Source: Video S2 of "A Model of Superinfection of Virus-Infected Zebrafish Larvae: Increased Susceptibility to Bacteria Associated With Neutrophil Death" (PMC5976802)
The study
The authors infect zebrafish larvae with sublethal doses of Sindbis virus (SINV) and the bacterium Shigella flexneri, one after the other, and test how one infection affects the response to the other, including neutrophil behaviour.

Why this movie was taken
It gives a close view of neutrophils at a local bacterial injection site in a co-infected larva. An anaesthetised mpx:GFP larva received SINV-GFP in the bloodstream at 72 hours post fertilization and Shigella-DsRed under the skin at 96 hours. Bright, compact green: neutrophils. Weak, diffuse green: SINV-infected cells (muscle fibres and mesenchyme, bottom left corner). Red: bacteria. White arrows mark neutrophils tracked by hand (six in all). Single panel, confocal maximum intensity projection, live imaging. Stated interval 1 min 30 s; the printed clock runs from 0 to about 3 h 09 min, with 0 being about 30 min after bacterial injection. Scale bar 20 µm. No Shigella-only control is shown in this movie.

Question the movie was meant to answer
How do individual neutrophils at the injection site behave in the presence of bacteria in a larva already infected with virus, and what is their state over the following hours?

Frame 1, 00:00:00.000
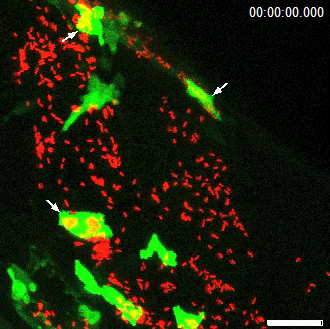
About half an hour after Shigella entered beneath the skin, neutrophils are already at the injection site and seem to be taking up bacteria. These mpx:GFP cells are the larva's fast phagocytes. From other work, they leave haematopoietic tissue or circulation, follow wound and microbial signals, crawl by actin-driven protrusion, engulf bacteria and kill them in phagosomes with granule proteins and oxidants. Shigella can resist this and damage host cells. Here the larva has also carried SINV for a day, so its neutrophils may be fewer or less able to cope; the movie follows whether individual cells stay motile and intact.

At this moment bacteria far outnumber neutrophils, and most lie as scattered single rods or small groups, apparently outside them. Several neutrophils are stretched or branched, shapes typical of crawling cells, and one is flattened along the body edge. The arrowed neutrophil (or tight pair) deeper in the tissue holds two compact DsRed masses, probably packed phagosomes, beside a dense bacterial clump. Most other neutrophils overlap with less DsRed, although a projection cannot separate engulfed bacteria from those above or below. Weaker, diffuse GFP in the deep corner marks SINV-infected tissue. One frame cannot show motility, killing or a virus effect.

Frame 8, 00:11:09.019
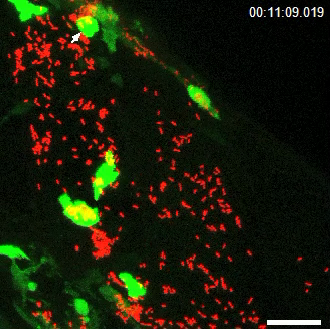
Over these 11 minutes the neutrophils behave in two ways. Lightly loaded cells patrol quickly: the stretched neutrophil travels roughly 10 µm toward the cluster at the body edge within about three minutes, and those beside the SINV-infected tissue change shape and place at nearly every time point. This fits actin-driven crawling, so a day of virus has not abolished motility here.

The arrowed, bacteria-laden neutrophils stay local. The deep one extends and retracts lobes while its two DsRed masses shift and merge into one region, moving with the cell body; this strengthens the case for engulfment. A second DsRed-containing neutrophil lies beside it at the end, either newly arrived or separated from a tight pair. The edge neutrophil shuttles along the surface and becomes more compact, and the uppermost one rounds up; whether that is a pause or early damage is unclear.

Most scattered bacteria and the dense clump remain, so clearance is not yet evident. Persistent DsRed cannot tell live from dead bacteria.

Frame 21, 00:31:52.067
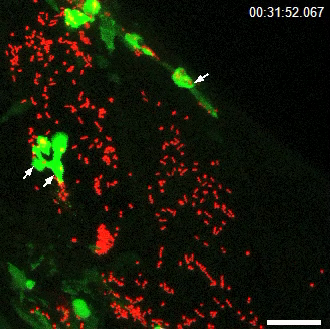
The most heavily loaded neutrophil dies, and another reaches its remains and then appears to tear in two. Between about 14 and 22 minutes the loaded cell stops making irregular protrusions, draws into rounded bodies joined by a neck, then swells and dims in GFP around its packed DsRed. By 24 minutes its outline is gone, leaving bacteria and faint GFP. Swelling, fading and sudden loss suggest membrane failure and leakage of cytosol, so probably lytic death; lethal Shigella doses deplete neutrophils in zebrafish larvae (PMC3764221), but the pathway is not shown.

A ramified neutrophil approaches before the rupture, reaches the site, probably drawn by damage signals, and drags the debris about 11 µm. At 27 minutes it is stretched over roughly 40 µm as two bodies joined by a thin tether, and by 29 minutes the tether has parted. The two pieces, about 97 and 29 µm², add up to the area of the single cell at 24 minutes, so fragmentation is likelier than two linked cells. In wounded zebrafish, swarming neutrophils also stretch and shed cytoplasmic fragments (PMC8298094).

The uppermost arrowed neutrophil loses its GFP between 16 and 17.5 minutes, leaving a dim haze with its DsRed still in place, so death is likelier than departure. The edge neutrophil stays rounded and nearly stationary, while unburdened cells still roam. Free bacteria persist, and SINV's contribution cannot be separated here.

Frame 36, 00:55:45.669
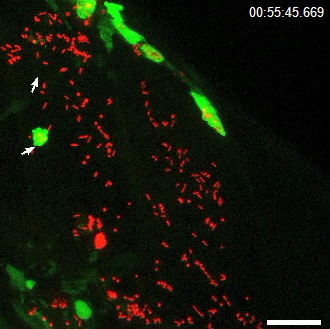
A second bacteria-laden neutrophil dies by lysis, while lightly loaded ones keep hunting. The larger of the two torn pieces climbs into the bacterial field by 40 minutes, spreads among the rods, becomes ragged and stretches into a beaded column by 51 minutes. It is still bright at 52.5 minutes, is a dim ghost of the same outline at 54 minutes, and by 56 minutes only faint GFP specks remain among the rods, so it ruptured in place. The smaller piece stays compact and local but keeps changing shape and still holds DsRed.

Something unlabelled also seems to gather bacteria. Between 35 and 41 minutes, with no neutrophil in contact, a row of rods draws into a ball and moves about 7 µm toward the dense clump, and the clump compacts by about a quarter. A lightly loaded neutrophil then touches both and crosses about 30 µm in three minutes. Afterwards the first cell's debris is drawn toward the clump too, about 10 µm of it with no neutrophil touching, while surrounding rods hardly move. An mpx:GFP-negative phagocyte, probably a macrophage, would explain this, since macrophages also engulf Shigella in larvae (PMC3764221); no marker here shows it.

The edge neutrophil, which I called nearly stationary, now slides along the surface and elongates. Near it, a DsRed-filled neutrophil turns dim and oval, possibly stressed. Scattered bacteria look sparser, but many remain.

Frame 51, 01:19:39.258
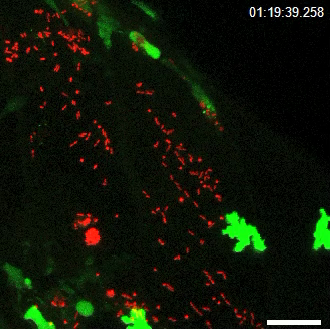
The arrowed edge neutrophil dies, and the small arrowed piece is lost as well, both probably by lysis, while fresh neutrophils sweep the site. The edge cell, bright and crawling at 56 minutes, loses about three quarters of its GFP over five minutes, leaving DsRed bacteria and bright specks in a dim remnant. The small piece, alive for some 37 minutes since the tear, breaks into rounded lobes by 1 h 04, is still bright at 1 h 05, and 1.5 minutes later is reduced to dim specks and rods. Loss with contents left in place fits membrane rupture better than departure. The edge cell fades more gradually than the others, so its membrane may have leaked slowly. Since the small piece held little DsRed, death may not simply track bacterial load; as a fragment, it may also have been short-lived for lack of a nucleus, which is not labelled here.

Bright, ramified neutrophils with little DsRed then appear at the edge, deep tissue and debris, so recruitment or local patrol continues. One stretches an arm onto a bacterial chain, whose touched end is then missing, suggesting uptake. Another overlaps DsRed at the deep bacterial group, but most rods remain.

The dim, DsRed-filled oval cell I suspected was stressed apparently survives. Whether SINV predisposes cells to die cannot be told without a Shigella-only larva.

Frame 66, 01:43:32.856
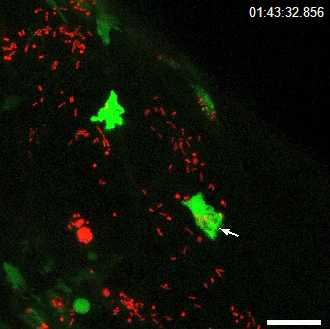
Neutrophils now mainly forage: no arrowed cell ruptures and loaded cells still crawl, but one unmarked cell at the body edge probably dies. At 1 h 23 the oval neutrophil I suspected was stressed still carries GFP with DsRed; by 1 h 24 a round, evenly DsRed body about 5 µm wide, without GFP, lies where its end had been, and it fades by 1 h 35. This fits a dying cell's remnant holding leaked bacterial DsRed. A DsRed-containing neutrophil beside it then stretches into the tissue. This cell, arrowed, sweeps down the bacterial field, covering about 60 µm in 11 minutes while spreading and re-polarising. By 1 h 43 it holds more distinct DsRed inclusions, and rods are sparser along its path, which suggests repeated phagocytosis, though some rods may simply be displaced.

Another neutrophil carries DsRed through the deep field, where rods also thin out. A third hugs the dense clump around 1 h 23 but leaves it largely intact, perhaps because the mass is too large to engulf or already lies inside an unlabelled phagocyte. The edge remnant stays fixed and dim, supporting that cell's earlier death.

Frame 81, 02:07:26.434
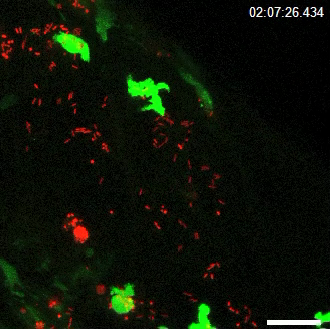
The neutrophil that swept down the bacterial field now dies, so the foraging phase was only a lull. From 1 h 45 rounded, GFP-excluding compartments open inside it, several holding DsRed. This supports my phagocytosis reading and suggests swollen phagosomes. The cell still changes shape at 1 h 51, then loses its protrusions and becomes smooth. Between 1 h 55 and 2 h 03 it draws into a nearly perfect sphere about 9 µm wide, its projected area falling from about 115 to 66 µm² without dimming, as if its cortex no longer polarised. By 2 h 04, one time point later, only a faint haze of GFP and DsRed remains where it stood. Abrupt loss in place again fits lysis, but here rounding and contraction come first, whereas the first cell to die visibly dimmed before it ruptured. Few distinct rods are left there, so some bacteria may already have been degraded.

A lightly loaded neutrophil meanwhile moves about 30 µm in three minutes, passes the vacuolated cell and leaves. Others settle in the upper and deep bacterial groups, overlapping DsRed where free rods thin out, consistent with uptake. The deeper one is partly rounded, possibly early stress. The dense clump persists.

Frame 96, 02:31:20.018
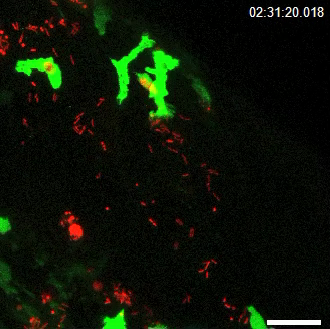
Neutrophils keep arriving and feeding, and the cell in the upper bacterial field shows uptake without visible collapse. By 2 h 15 it is compact, with scattered DsRed. It then crawls to a bacterial chain, where DsRed curves along its contact side at 2 h 20 and gathers into one round compartment by 2 h 23 to 2 h 26. This probably reflects phagosomes clustering or fusing. It later elongates and moves off with this cargo, leaving most of the chain rearranged, so contact displaced many rods without clearing them.

The deep, partly rounded neutrophil recovers. At 2 h 14 it flattens and extends arms, by 2 h 15 it is elongated beside the bacterial cluster, and by 2 h 17 it has crawled off. The rounding was therefore reversible, and the cluster it uncovers persists, so much of its DsRed overlap was contact rather than uptake.

From 2 h 26 a neutrophil already packed with DsRed enters along the body edge and crawls inward behind a broad, GFP-poor front, probably a thin leading sheet. By 2 h 31 two bright, ramified, lightly loaded neutrophils have joined it near the rods there. Motility and supply of neutrophils therefore persist, even in a heavily loaded cell, yet the dense clump and many free rods remain.

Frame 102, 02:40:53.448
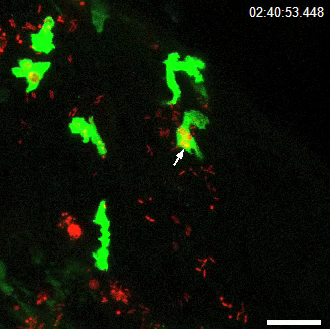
Neutrophils now clear part of the bacterial field, and none visibly collapses. One lightly loaded cell crawls from the deep tissue to the bacterial chain, wraps around it by 2 h 39, and lies over it 1.5 minutes later with small DsRed spots inside. Only one or two rods remain beside it, so uptake probably succeeded where the earlier contact left most rods behind, though some may be hidden beneath it. Another cell covers roughly 20 µm between some time points without settling, so fast patrol persists.

The arrowed neutrophil at the body-edge rods, probably the loaded cell of the last interval, carries packed DsRed. It extends long arms, contracts into a block at 2 h 38, then spreads again beneath a bright, branched neighbour that moves over it. That recovery argues against irreversible rounding, but its dimmer upper lobe could be thin cytoplasm or early damage. The upper-field eater stays motile with its round compartment, so engulfment need not kill quickly. The dense clump persists.

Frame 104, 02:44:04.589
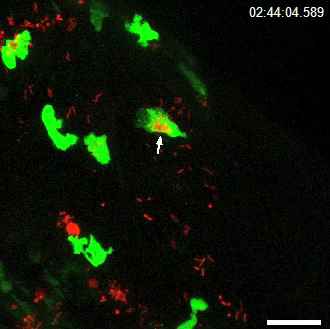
The arrowed, bacteria-packed neutrophil is still crawling: it bends into a U, then resolves into a polarised wedge and shifts about 10 µm away from the body edge. Its GFP-poor lobes appear at both ends of the U, then only at the front, opposite a narrow tail. They are therefore probably thin, actin-rich leading sheets, which weakens my early-damage reading. Its DsRed stays packed in the cell body, so a heavy load has not yet stopped it polarising.

Contact sometimes does clear bacteria. The cell that lay over the bacterial chain slides off carrying several DsRed spots; about two thirds of the rod area seen there before contact is gone, and only a few rods at the margin remain. This is good evidence for uptake, though incomplete. Elsewhere contact is less effective: the branched neighbour leaves the edge rods behind, and another neutrophil contracts against the deep bacterial group, then turns to the dense clump; both persist.

One lightly loaded cell travels about 20 µm in 1.5 minutes, and another enters from deeper tissue. No death is evident.

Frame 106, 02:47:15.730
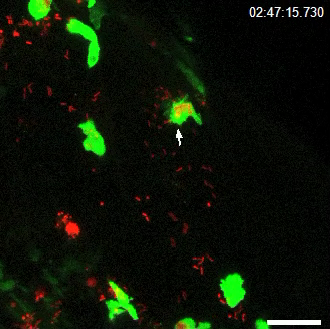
The arrowed, bacteria-packed neutrophil can still re-polarise but makes little net progress. It reverses within 1.5 minutes, returning about 10 µm toward the body edge, and its GFP-poor lobe switches to that side, which supports my leading-sheet reading. It then contracts into a spiky, compact body with one arm. Its DsRed cargo stretches and bunches with the cell, as internal phagosomes would. Compaction preceded some earlier deaths, but this cell is neither smooth nor spherical. Its retreat uncovers rods where it had lain, so it had not eaten everything it covered.

A lightly loaded neutrophil crawls about 30 µm in three minutes, crossing a small group of rods and leaving them rearranged rather than cleared. The cell beside the dense clump leaves it intact; probably the same cell then spreads over the deep bacterial group, where overlapping DsRed may reflect uptake. Other neutrophils enter from deeper tissue, one reaching rods there, so supply continues. No death is evident.

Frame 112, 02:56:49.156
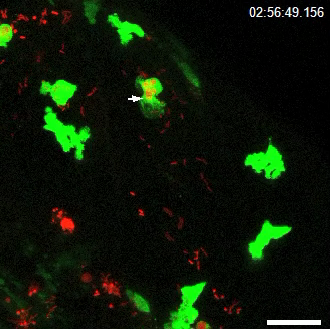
The bacteria-packed, arrowed neutrophil still re-polarises but stays among the edge rods. It stretches toward the body edge, then turns within 1.5 minutes, and its GFP-poor lobe switches from one end to the other. Its DsRed remains packed in the body, now joined by a neck to that broad dim lobe. This still favours a leading sheet, but a necked shape preceded the first death, so early failure remains possible.

A neighbouring neutrophil extends to a few rods, rounds almost into a sphere, then becomes angular again 1.5 minutes later, so rounding alone does not mean death.

Supply increases: three bright, lightly loaded neutrophils enter along the body edge, and a ramified one arrives from the opposite side, probably following bacterial or damage signals. Yet clearance lags. The cell spread over the deep bacterial group leaves, exposing a large cluster, so the overlap I read as possible uptake was mostly contact. The dense clump persists, and no rupture is evident.

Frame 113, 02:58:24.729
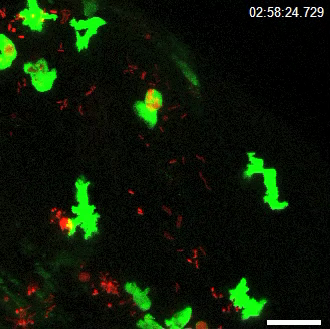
Recruited neutrophils now attack the persistent bacterial groups, while the arrowed, bacteria-packed cell reorganises without rupturing. Within 1.5 minutes its broad, dim lobe gives way to a bright, DsRed-free one. The whole outline keeps nearly the same area, about 92 to 97 µm², so the bright lobe is probably the same cell's sheet retracting and thickening, not an added neighbour. Retained GFP argues against leakage so far. Its cargo, however, is confined to a smooth oval joined to the bright lobe, a two-part shape like that of the first cell to die, so its fate stays open.

A ramified, lightly loaded neutrophil, probably the one lying deep to the arrowed cell before, travels about 30 µm and presses an arm onto the dense clump, which remains largely intact. Another reaches rods in the deeper tissue.

The neighbour that had recovered from rounding crawls off its rods, leaving several behind, yet shows two round, GFP-poor compartments with faint DsRed, probably phagosomes. Similar compartments preceded the sweeping cell's death near 2 h.

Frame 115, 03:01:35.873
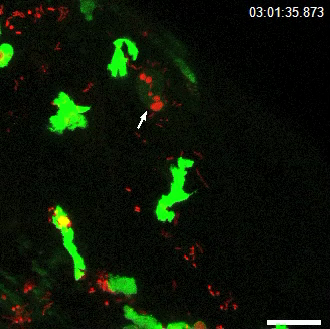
The bacteria-packed, arrowed neutrophil dies, almost certainly by lysis. By 3 h 00 it has lost its lobes and become a smooth, evenly dimmed oval about 14 by 9 µm, with DsRed masses spread through it. About 1.5 minutes later only a faint GFP ghost of similar outline remains, with the DsRed still in place as round masses. The oval covers slightly more area than the two-part cell before it, so the bright lobe was drawn back into the body. Its GFP is nevertheless about a quarter dimmer, which suggests dilution as water entered, early leakage, or both; cytosolic GFP then escaped through the ruptured membrane. Cargo probably stays clumped in phagosome remnants. The two-part shape therefore marked late failure, not reorganisation as I wrote.

Healthy neutrophils keep working nearby. One curls beside the remains, perhaps drawn by damage signals; another covers about 35 µm into the central rods. The dense-clump visitor leaves it intact, then probably the same cell stretches back from the deep group to engulf or grip it. Many free bacteria persist.

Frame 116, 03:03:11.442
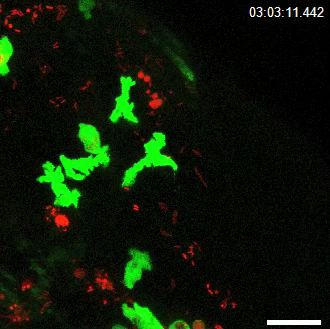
The dead neutrophil's last cytosol disperses, completing the lysis: within 1.5 minutes the faint GFP ghost fades to background, while its round DsRed masses keep their arrangement. This supports cargo held together in phagosome remnants, though whether the bacteria are alive is unknown. The neutrophil that curled nearby slides alongside without visibly taking them up, so cleanup of the corpse has not begun.

Surviving neutrophils remain fast, but contact again outruns clearance. The stretched cell releases the dense clump, which looks intact, so what I called engulfing or gripping was only contact. Other neutrophils withdraw from the deep group and from rods they had covered, leaving bacteria behind. Three neutrophils now lie close together above the clump, perhaps drawn by shared signals, though their paths may simply cross. One contains faint DsRed.

In the deep tissue, a rounded body shows a GFP rim around DsRed; it could be a loaded neutrophil under stress, but its fate is not yet visible.

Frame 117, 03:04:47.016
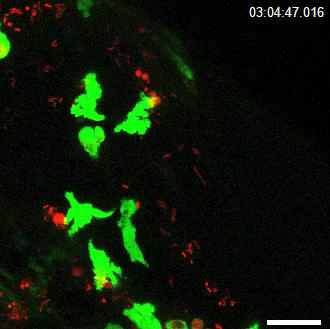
Neutrophils turn to the dead cell's remains: one now presses its tip onto the largest round DsRed mass, with strong overlap, while the smaller masses keep their arrangement. This is the first clear contact with the corpse since its GFP faded, and it may be the start of corpse uptake, drawn by damage or bacterial signals. But earlier overlaps proved to be only contact, so engulfment is unproven.

The tight group above the dense clump breaks up within 1.5 minutes, so it was at most a brief gathering. A branched neutrophil presses on the clump, which stays largely intact, and another bright cell covers part of the deep bacterial group. Paths cross too quickly to assign every identity. A dimmer neutrophil, probably the one nearby before, stretches about 25 µm long toward two rods and shows a round GFP-poor compartment, perhaps a phagosome.

The faintly DsRed-laden cell becomes lobed but keeps its GFP, and the deep rounded body with the GFP rim is unchanged. No new lysis is evident.

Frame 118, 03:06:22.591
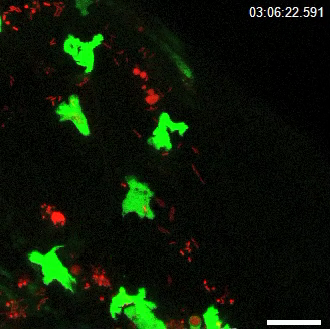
Neutrophils let go of both targets, so the contact with the corpse was a brief probe, not the start of uptake as I suggested. Within 1.5 minutes that cell moves about 13 µm away, and the dead cell's round DsRed masses keep their size and arrangement. The dense clump is also bare and intact, and the deep bacterial group is uncovered again. Fast protrusion and retraction therefore continue without effective capture, perhaps because large masses resist engulfment, or because the clump already lies inside an unlabelled phagocyte.

The dimmer neutrophil shortens from a column into a broad sheet. A DsRed spot now overlaps its body where a rod had touched its flank, probably uptake, beside small GFP-poor compartments that may be phagosomes. The faintly DsRed-laden lobed cell becomes elongated and polarised, which argues against imminent death.

In the deepest tissue, the rounded body's GFP rim disappears, leaving grainy DsRed. Lysis is possible, but the GFP may have belonged to a departing neighbour, and the body is cut by the field edge.

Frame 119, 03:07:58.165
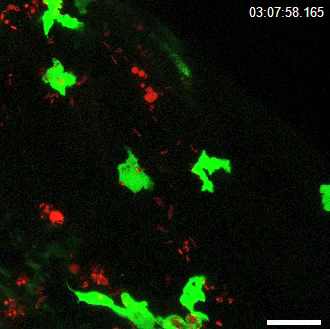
Neutrophils still migrate fast while the large bacterial deposits stay put. In about 1.5 minutes, the cell that probed the corpse moves a further 20 µm or so away. The faintly DsRed-laden neutrophil crawls about 15 µm and keeps both its GFP and its cargo, so it remains functional. A bright neighbour probably shifts onto the upper bacterial group, where DsRed overlaps it, and another neutrophil enters at the far side.

The dimmer neutrophil carries its DsRed spot along as it moves roughly 10 µm, strengthening the case that this bacterium is inside. It also spreads against the rod at its flank, perhaps starting a second capture.

In the deepest tissue, GFP again surrounds the grainy DsRed and overlaps a second round mass beside it. This weakens my suggestion of lysis there: the lost rim may have belonged to a neighbour that came and went, or another neutrophil is now enclosing the debris. The corpse masses and dense clump are unchanged, and no new death is evident.

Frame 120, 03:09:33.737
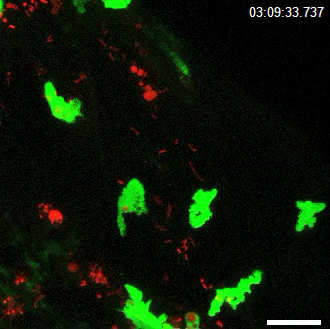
Neutrophils are still motile as the movie ends, about 3 h 40 min after bacterial injection, but they sample bacteria more than they clear them. The dimmer neutrophil crawls about 10 µm, keeping its DsRed spot inside while trailing a narrow tail, which further supports uptake. The rod at its flank stays behind, so the second capture I suggested did not happen. A bright neighbour moves about 14 µm and exposes a long rod or chain, and the upper bacterial group is also uncovered. Another neutrophil stretches over rods near the deep tissue; its DsRed spots sit where those rods already lay, so this is only contact so far.

GFP leaves the grainy deep mass but still rims its round neighbour, so the coming and going of GFP probably reflects passing neutrophils, not lysis.

The corpse masses and dense clump persist. Repeated losses of arrowed neutrophils therefore coexist with active recruitment and incomplete clearance; SINV's share needs the missing Shigella-only control.

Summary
Neutrophils crawl by actin-driven protrusion, engulf bacteria into phagosomes and are replaced by recruitment, but the cells doing the eating can die. At 0 min several already carry DsRed among many scattered Shigella. The most loaded arrowed cell swells, dims and ruptures between about 14 and 24 min; the uppermost one loses its GFP in place by 17.5 min. A neutrophil that reaches the remains apparently tears in two at 27–29 min; its larger piece becomes a dim ghost at 54 min, and its smaller piece is lost at 1 h 05–1 h 07. The edge cell fades from 56 min to 1 h 01. A foraging lull follows, broken by one probable unmarked death near 1 h 24: one arrowed cell sweeps about 60 µm through the bacteria by 1 h 43, fills with compartments, contracts to a sphere and is gone by 2 h 04. From about 2 h 26, more motile neutrophils enter, one already packed with DsRed. That last arrowed cell rounds and dims at 3 h 00 and loses its cytosolic GFP by 3 h 03, leaving round DsRed masses. Free rods become much sparser, through uptake, displacement, death or DsRed fading. The dense clump compacts early, then with the deep groups survives repeated neutrophil contact to 3 h 09.

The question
The movie answers partly. In this SINV-infected larva, neutrophils reach Shigella, crawl fast and engulf some, yet every arrowed cell is lost, most with GFP fading in place as in lysis. The clearest frames are 14–24 min, 52–56 min, 1 h 43–2 h 04 and 2 h 56–3 h 03. Neutrophils remaining at 3 h 09 are motile and mostly intact, so death is not universal; arrows also select which fates we follow. A companion lower-magnification movie includes a Shigella-only larva. There, bright neutrophil signal roughly doubles within about 2 h, neutrophils also hold GFP-poor compartments with DsRed, and a dense clump also persists under contact. Those features therefore do not require virus. Deaths were not compared between the larvae, so the movies cannot show that the virus raises death or impairs clearance.

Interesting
1. Lysis leaves cargo in place. At 3 h 03 cytosolic GFP disperses but round DsRed masses persist to 3 h 09, perhaps as phagosome remnants. Pattern: very sure; remnants: moderately. Test with a phagosome-membrane reporter, propidium iodide and a bacterial viability reporter, with caspase inhibition in the larvae.

2. Bacteria are gathered without a visible neutrophil. At 35–41 min a row of rods balls up and the dense clump compacts by about a quarter with no GFP cell touching; debris is then drawn in too. An unlabelled macrophage could hold the clump, which would explain why neutrophils leave it; tissue forces or sticky extracellular DNA are alternatives. Gathering: very sure; macrophage: moderately unsure. Test with an mpeg1 macrophage reporter, macrophage depletion and a DNA dye.

3. A torn-off neutrophil piece, about 29 µm², seems to survive and change shape for some 37 min before it is lost. Tearing: fairly sure; lack of a nucleus: unknown. Test with nuclear and membrane labels at shorter intervals.

